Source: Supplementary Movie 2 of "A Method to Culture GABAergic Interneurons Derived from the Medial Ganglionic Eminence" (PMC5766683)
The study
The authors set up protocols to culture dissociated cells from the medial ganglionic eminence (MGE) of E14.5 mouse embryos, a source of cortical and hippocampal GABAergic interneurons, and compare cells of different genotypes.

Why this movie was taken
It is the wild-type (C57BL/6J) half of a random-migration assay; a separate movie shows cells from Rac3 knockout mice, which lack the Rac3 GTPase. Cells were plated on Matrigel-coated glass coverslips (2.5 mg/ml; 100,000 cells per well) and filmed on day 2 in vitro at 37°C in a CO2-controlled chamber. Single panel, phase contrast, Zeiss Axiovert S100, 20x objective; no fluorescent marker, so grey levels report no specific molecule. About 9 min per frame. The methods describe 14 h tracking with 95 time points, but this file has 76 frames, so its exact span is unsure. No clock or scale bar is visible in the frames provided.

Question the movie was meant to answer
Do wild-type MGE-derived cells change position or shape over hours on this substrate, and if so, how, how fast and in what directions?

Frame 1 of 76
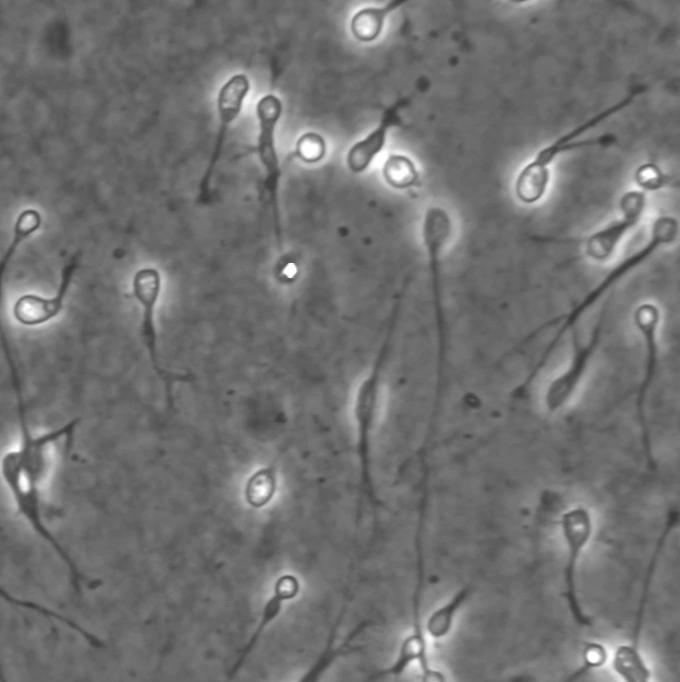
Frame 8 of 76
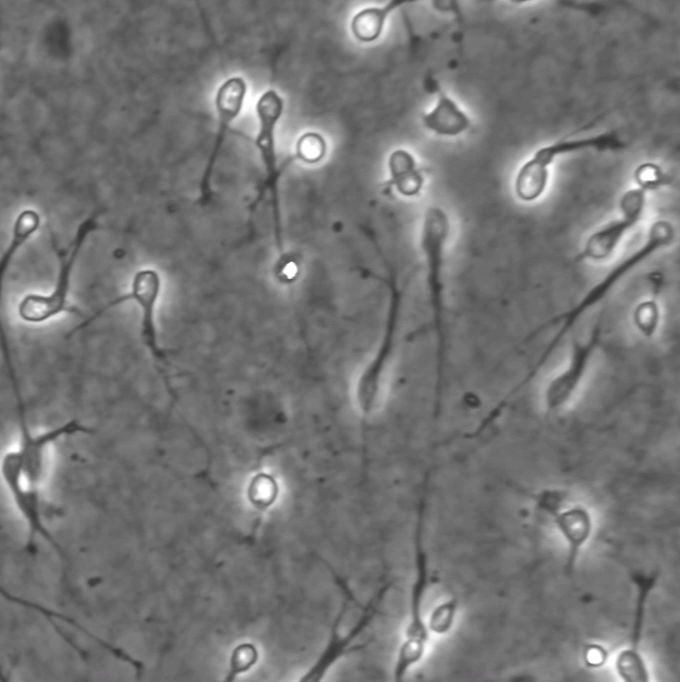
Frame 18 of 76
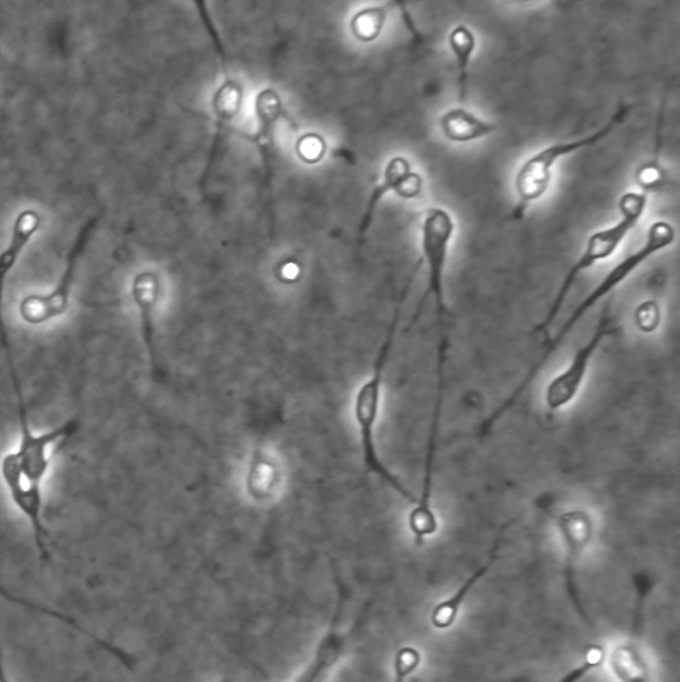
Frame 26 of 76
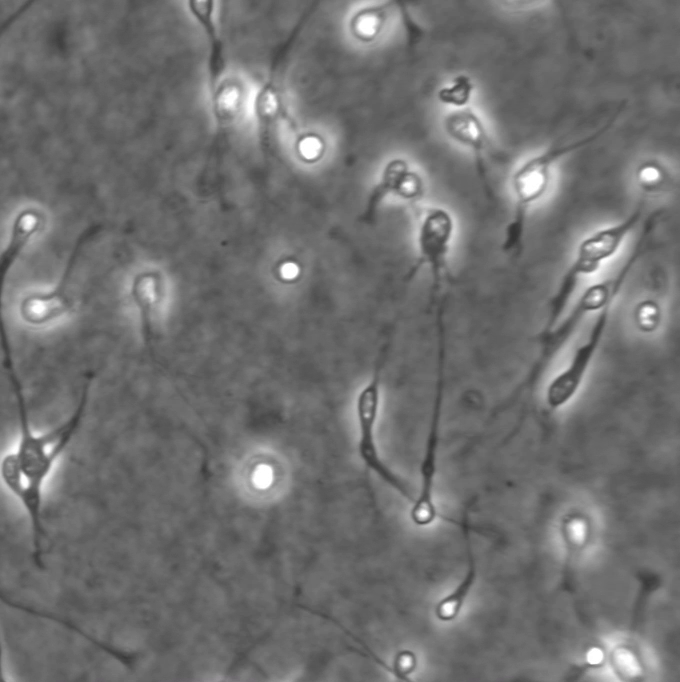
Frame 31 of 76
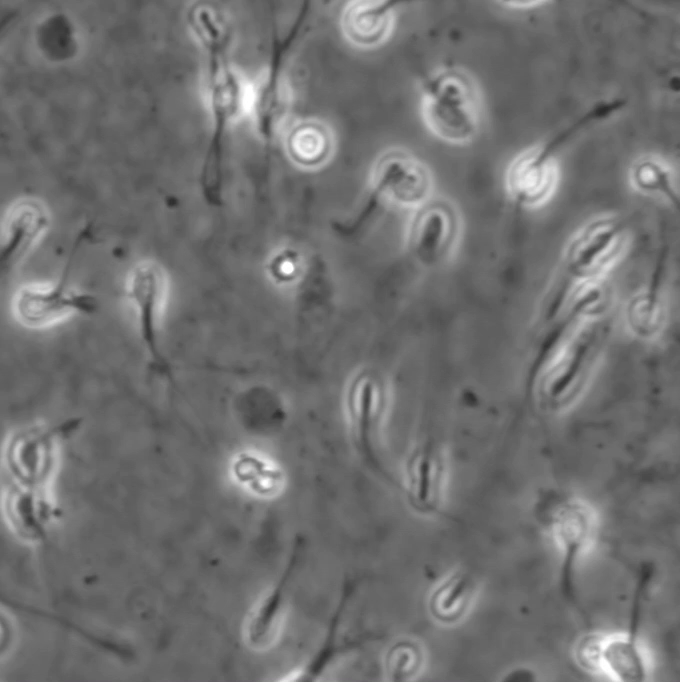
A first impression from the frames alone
A sessile cell swaps its dominant growth cone repeatedly between the same two poles. Seen: the soma barely moves, but the dominant growth cone is at the upper-right pole (frames 1-18), the lower-left pole (20-28, while the upper process thins), the upper-right pole again (31-50), the lower-left pole (52-58), then the upper-right pole (61-76). Both cones coexist briefly at the swaps, and the soma becomes rounder and brighter around two of them. The notes called each swap a single reversal; together they form a repeated see-saw on a fixed axis. Inference: the poles may compete for a limited pool of actin and microtubule support, with a memory of two permitted sites. This resembles the alternating neurite growth known from unpolarised neurons. Uncertain: the 28-31 swap coincides with a focus change, and a neighbouring migrant near the lower pole may own some later processes there.

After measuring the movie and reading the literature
A parked young neuron reverses its front once
A young mouse inhibitory neuron that stays almost in place grows a new tip from its rear end twice in about 11 hours; in the second episode the front process withdraws and then regrows, but the first is blurred by a focus jump and shows both ends present together, so only one full there-and-back reversal, in one cell, is secure.

Young inhibitory neurons from the medial ganglionic eminence crawl behind a leading process tipped by a growth cone. One oval cell near the top right of this wild-type movie hardly moves. The first reader saw its dominant cone switch four times between the same ends. Two of the four switches hold. They form one there-and-back reversal in 1 of 13 cells viewed. The test needed for 'see-saw', coupling of the ends, did not pass.

In frames 1-16 the upper-right process carries a thick cone. At 17-18 a second cone buds from the lower-left end. The upper process thins and measures zero by 25-28, yet a pale outline remains, and after the focus jump at 28/29 a sharp cone lies near the old reach. The lower process is now the blurred one and fades around 35-37. The first 'swap and return' is therefore mostly two coexisting processes at different depths.

The second episode is real. The upper process, reaching 102-130 px at frames 45-48, shrinks from 49 and is gone at 52-57. A lower cone grows from 50-51. At 59 a new upper cone lies only 33-47 px from the soma centre, so it has regrown rather than come back into focus; focus was steady. Before this the soma becomes dumbbell-shaped, shifts toward the upper cone and slips back. Reading that as an aborted nuclear step is inference. After 61 the upper cone is lost and regained once more, with a neighbour touching the lower end.

Over frames 1-60 the two areas are anti-correlated (-0.80), but only -0.31 at a looser threshold. In the focus-stable window the value is -0.44 after removing focus, 2 of 16 shifts do as well, and same-frame changes are unrelated (-0.12). Competition for cytoskeleton is untested; memory of two sites is unsupported, since an elongated soma has two natural ends.

One of six Rac3 knockout cells viewed makes a single pole change within about one frame. Two wild-type neighbours that first seemed to switch do not count.

The source paper does not describe this in the passages and figures examined. The closest result, brief polarity reversals in control MGE cells (PMC11412908), with new processes forming at the soma while the old retracts (PMC10695954), already covers the behaviour in essence. What remains is one example in a nearly stationary cell.

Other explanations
1) Focus/depth artefact: explains most of the apparent swap at 24-31; for 49-60, probability 0.05, because the new cone is at a different place from the old. 2) The two processes change independently and coincide by chance: 0.2; supported by 2 of 16 shifts, the focus-corrected -0.44 and the near-zero same-frame change correlation. This rival concerns coupling; the withdrawal and regrowth themselves remain. 3) Lower process belongs to another cell: 0.05 for 18-28 and 51-58 (shaft joins the soma, no other soma near); likely for many lower structures at 61-76. 4) Stress or rounding near the end: cannot tell, focus drifts too. 5) Aborted nuclear step (dumbbell soma 46-52) leading to reversal: compatible, seen once, order only.

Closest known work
Nearest: PMC11412908 (passages opened): control MGE cells show frequent, very short polarity reversals, more and longer with active PAK3. Same cell type and reversal; differs in being defined by nuclear direction in migrating cells. PMC10695954 (passages opened): new processes form at the soma/swelling while the former leading process retracts, including polarity reversals; migrating interneurons, ciliary cAMP/cGMP. PMC4522564 (passages opened): frequent polarity reversals of MGE cells on N-cadherin and small back-and-forth gliding on laminin. PMC13538037 (passages opened): unpolarised pyramidal/hippocampal neurons extend one neurite at a time while others slow or retract; actin-based oscillator; different neurons. PMC4389351 (passages opened): review; inhibitory neurons with low soma motility alternately extend and retract short processes. PMC3911915 (opening seen only): neurite competition model. Left as new: only that a nearly stationary MGE-derived cell on Matrigel does one full there-and-back reversal along one axis.

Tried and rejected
First wedge was centred 30 px too low and gave no anti-correlation (-0.09); recentred on the true soma. Whole-soma segmentation failed where neighbours merged. The control wedge rose when neighbours entered from about frame 35-44, so the loose threshold is not trusted. A second focus proxy landed on the wrong place (zeros); the a check series was used. My earlier statement that two wild-type neighbours switch sides is withdrawn: on closer view both already have faint upper processes before the focus jump, are bipolar for many frames, and a migrant passes over one. Rac3KO cell C: lower process persists, upper one is a neighbour's. Within-window shift and lag tests did not establish coupling.

